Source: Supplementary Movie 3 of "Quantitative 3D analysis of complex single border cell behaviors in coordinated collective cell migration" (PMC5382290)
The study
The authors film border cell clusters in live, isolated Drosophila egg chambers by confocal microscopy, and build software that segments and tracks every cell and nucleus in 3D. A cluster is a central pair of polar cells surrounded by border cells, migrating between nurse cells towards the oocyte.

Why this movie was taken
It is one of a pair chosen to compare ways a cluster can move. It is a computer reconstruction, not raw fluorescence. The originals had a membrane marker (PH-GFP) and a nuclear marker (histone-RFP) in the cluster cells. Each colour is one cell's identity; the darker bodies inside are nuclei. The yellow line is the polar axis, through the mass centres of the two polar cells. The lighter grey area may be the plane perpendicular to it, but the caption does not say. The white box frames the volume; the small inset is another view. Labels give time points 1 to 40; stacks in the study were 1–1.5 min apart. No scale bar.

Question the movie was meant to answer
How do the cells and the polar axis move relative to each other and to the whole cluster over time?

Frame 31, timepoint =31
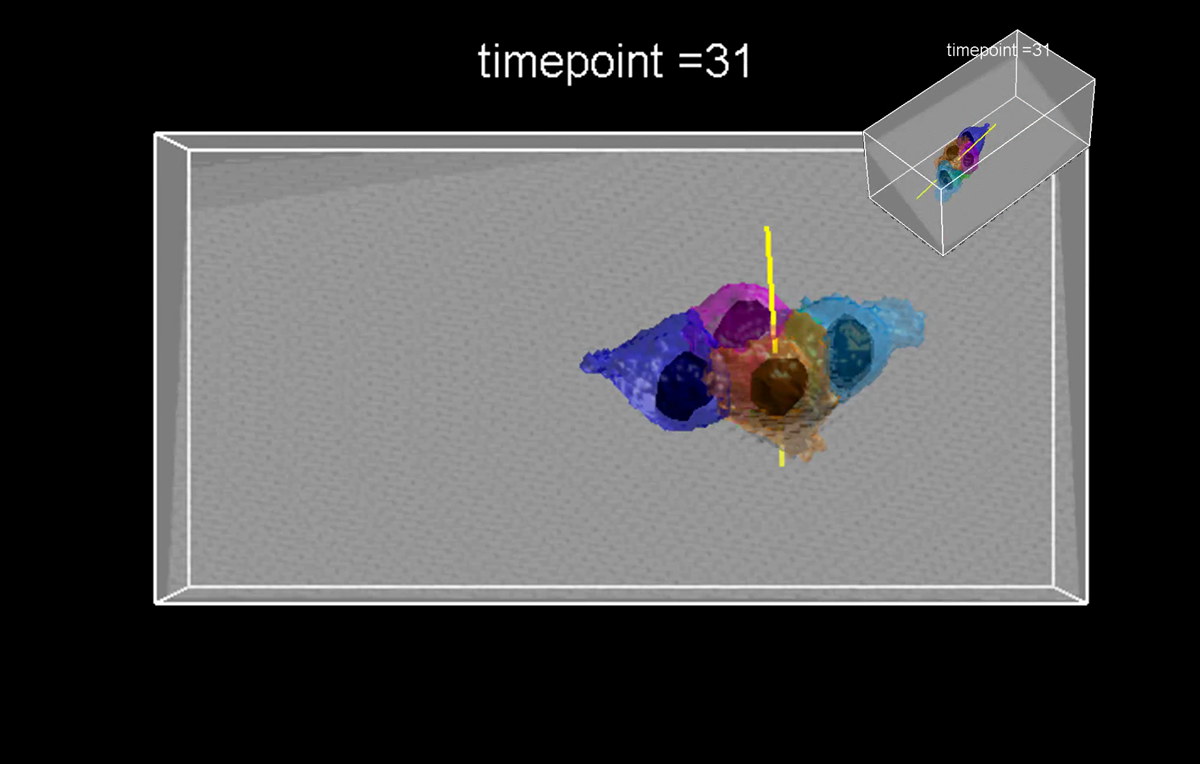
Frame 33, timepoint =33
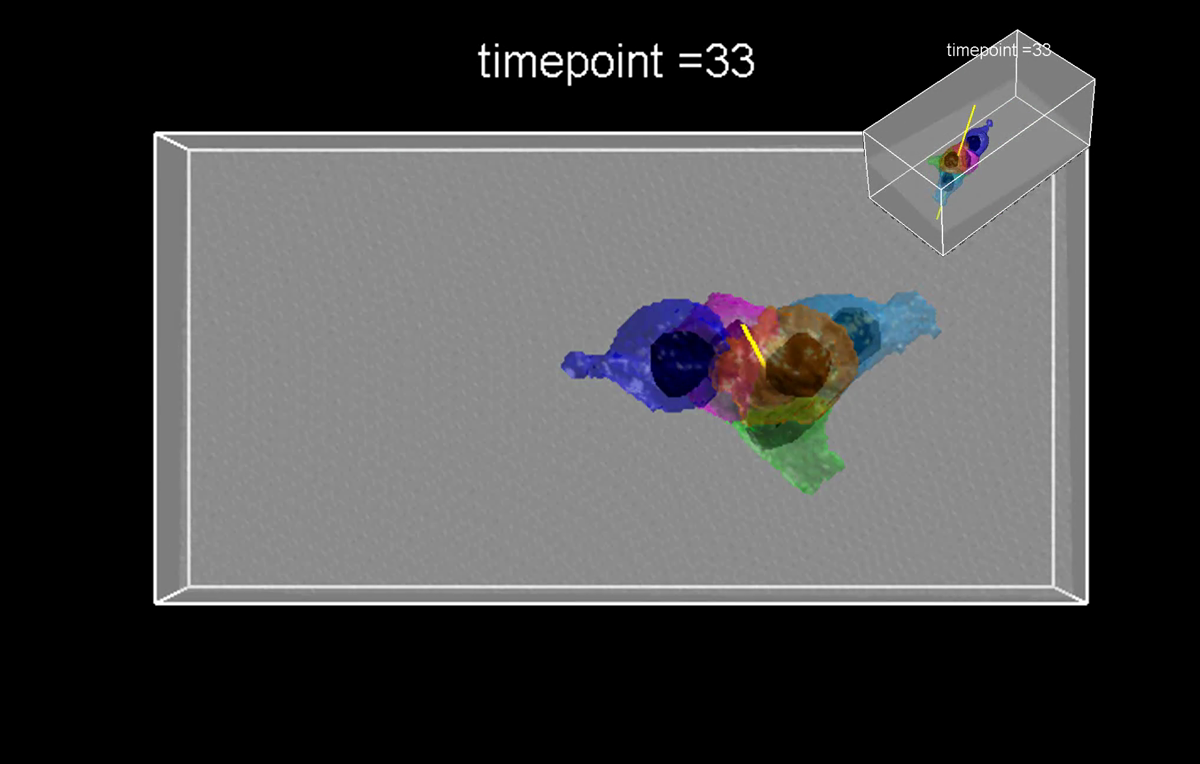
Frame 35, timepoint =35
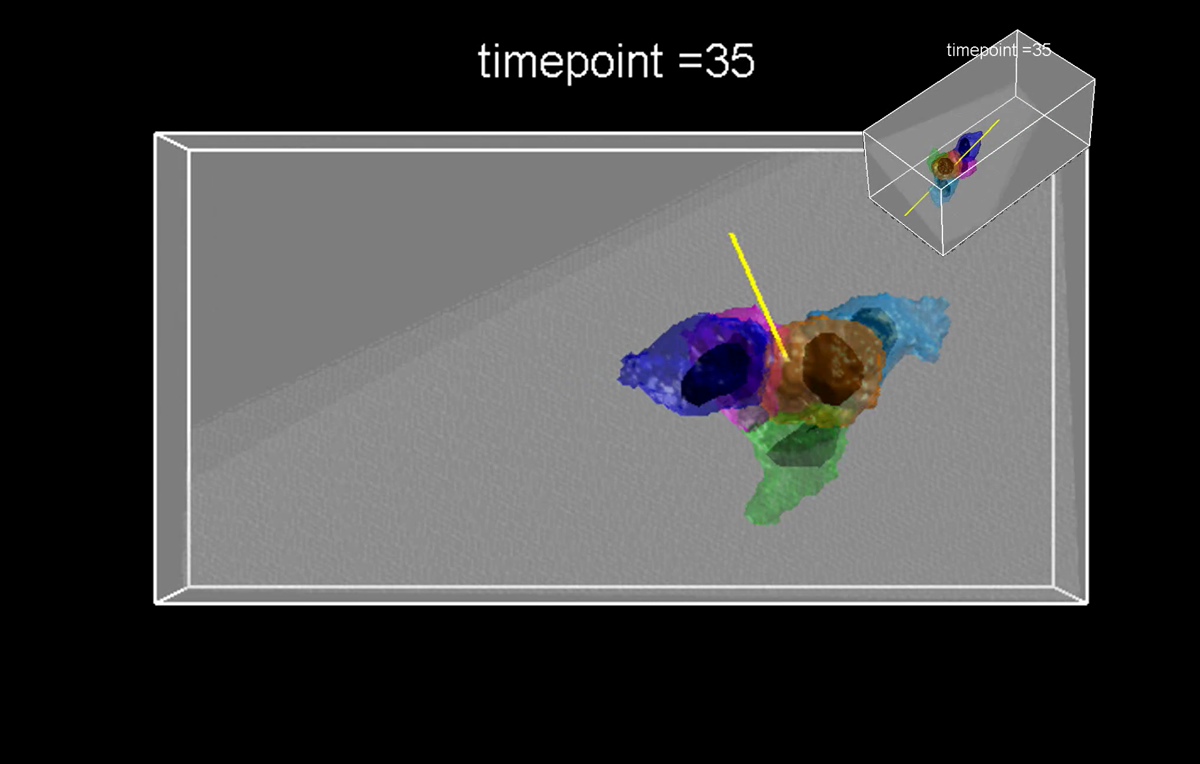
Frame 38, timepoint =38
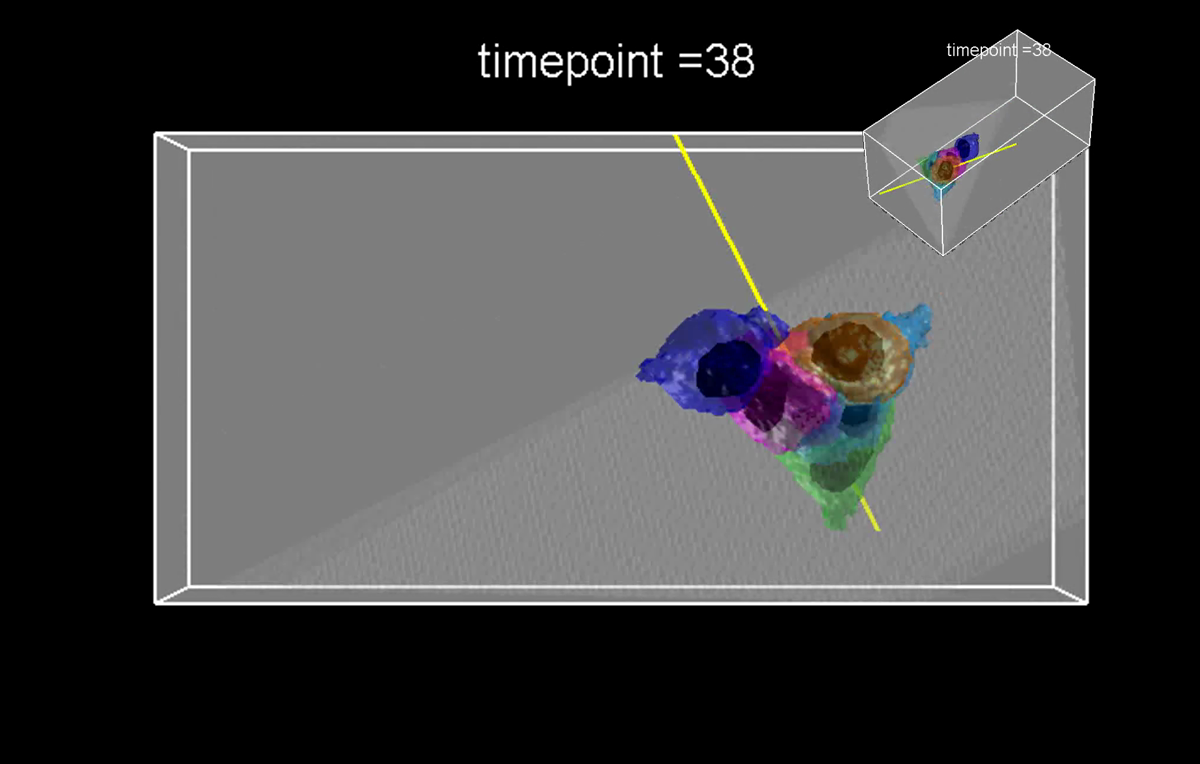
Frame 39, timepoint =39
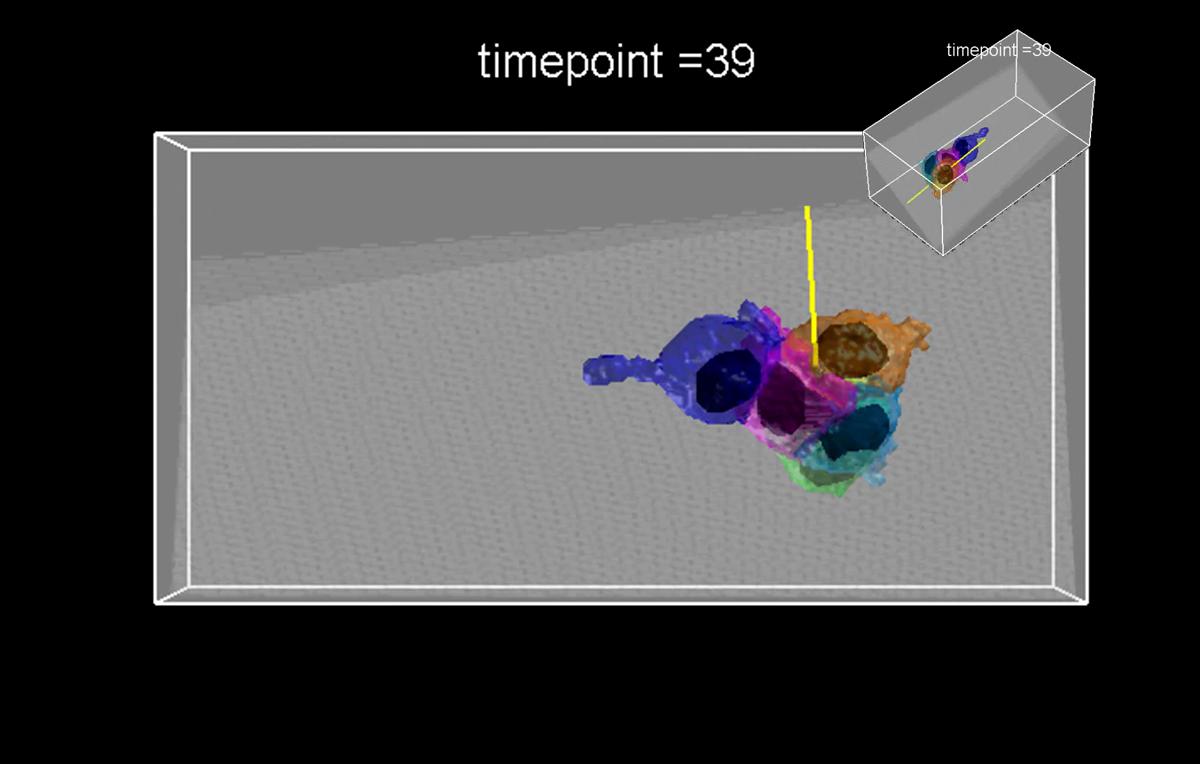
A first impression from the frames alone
The outer shell circulates around the core in one sense while the polar axis ends near where it began. Seen: from about 32 the near central cell moves toward one flank. The deep side neighbour emerges on the opposite flank (32-34), the flank cell slides from one flank to the other beneath the rear and central cells (33-38), and the leader passes beneath the central cell to that same flank (36-39). A single roll about the direction of travel predicts all four shifts. The polar axis instead leans one way at 31, returns by 33, leans again at 34, and swings and reverses at 38-40, with little net turn. Inference: the border cells may roll as a shell over a core that is only loosely coupled to it. The leader's displacement could then be part of this roll and not a separate leader-exchange event. The background compares clusters by their polar axis, so a shell turning over a nearly still core would be scored as not spinning.

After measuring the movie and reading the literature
Outer cells circulate while the central axis stays
Near the end of one border-cell movie labelled 'running', at least three of the five outer cells move round the central pair of cells in the same direction, while the line through that pair ends almost where it began.

Two tests are missing. Shell against axis was measured in only one cluster, and the matching test in the rotating cluster, where shell and core should turn together, was not completed. A rigid-roll test was run and is not decisive.

Border cells travel as a small group of outer cells around two polar cells. The first reader saw that, late in a 'running' movie, the outer cells seem to circulate about the direction of travel while the line through the polar cells ends where it began.

The movie holds two views of one scene, so depth can be recovered. Between timepoints 31 and 40 the polar axis wobbles but ends 13 degrees from its start and never strays more than 25. The same code follows a large axis turn in the rotating movie, and a roll of about 77 degrees earlier in this one, so a still axis is not a blind spot.

Three of the five outer nuclei, magenta, orange and light blue, move roughly 100 to 200 degrees round the core in one sense. All three agree in 85 to 95% of jittered repeats. A fourth cell, green, shifts the same way by its tip. The rear, blue cell turns 15 or 51 degrees depending on the centre used. So the circulation is seen, but not proven for every outer cell.

Is it one roll or several cells sliding in turn? The timings differ, and light blue first drifts the other way. A rigid rotation leaves 39 of 73 pixels, rejected at my assumed reading error but not at twice that error. Movie 11 helps: the leader of this cluster stretches beneath its neighbour, puts out a new tip on the far flank, then withdraws its old front. I favour sequential sliding with a change of leader at about 60%, and a coherent shell roll at about 25%. That the axis was not dragged round is measured; loose adhesion is untested. A segmentation error at the fast crossing cannot be excluded without raw images.

The source paper poses this very question and reports that border cells can slide over polar cells and exchange neighbours, with a stable axis in running mode. It does not describe this event in the passages read: Figure 3f stops at 42 minutes and Figure 5b at 27.8, both before it. The reader's worry that such a cluster would be scored as not spinning is mistaken, because modes are classified from nuclear motion.

What remains new is narrow: in one cluster captioned as running, several border cells shift in a shared sense around a nearly fixed polar pair. Separate angular velocities from the authors' 3D tracks would settle it.

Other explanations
1. Coherent shell roll over a loosely coupled core (first reader): about 25%. For: shared sense; burst at 36-38; rigid fit survives doubled noise. Against: residual 39/73 px, different timings, light blue first drifting the other way, blue turning little about the axis centre. 
2. Segmentation or identity error: about 10%. For: the light-blue nucleus jumps about 100 px (about 12 um, inferred from the Fig. 3 scale bar) in 1-2 timepoints, and no raw fluorescence is available. Against: its surface spans both flanks during the crossing; the paper reports bursts near 10 um/min. 
3. Whole cluster, polar pair included, turns and the line hides it: about 5%. Against: steps at 31-40 are at most 24 deg with no progressive sweep, and the line leaves the cluster on the same reddish near side. Spin of the pair about its own axis is invisible to the line. 
4. No true leader change, only a roll: disfavoured as a separate account. By 38-40 orange is about as far forward as the former leader (x 242/246/237 against 255/249/247 px) and the leader builds its own new tip; a roll carrying this along is covered by rival 1.

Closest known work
PMC5382290 (source; opened, passages and figures): nearest. Same: border cells slide over polar cells, exchange neighbours, change places. Differs: its worked example is one cell passing between neighbours whose arrangement 'remains largely unchanged', in another cluster. Left as new: in this 'running' cluster at least 3 of 5 cells shift in one sense with the axis nearly fixed. 
PMC8129793 (opened, passages): tumbling of border-cell clusters in nonstop mutants from projected live imaging; no shell-against-core comparison in passages read. 
PMC13128136 (opened, one passage): model with two non-migratory polar cells; no rotation passage returned. 
PMC6718686 (abstract only): restriction of protrusions to the leader. 
Six searches gave nothing closer. Earlier rotation reports cited by the source (its refs 2 and 13) were not opened.

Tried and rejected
The line fit's formal error was uninformative (constant 57 deg), so step sizes and the Movie 4 control were used instead. Automatic nuclear segmentation was not used. Green's nucleus could not be placed in depth late on. A rigid-rotation null was run: it weakened my earlier rejection of a coherent roll, which fails if reading noise is doubled, so that rival was raised. Frames 8-24 were tried as a coupled episode but too many nuclei were hidden. Movie 4 nuclei were looked at for a coupled-shell control, but the crop cut off the cluster, so that test is missing. Movies 6 and 7 were not measured.

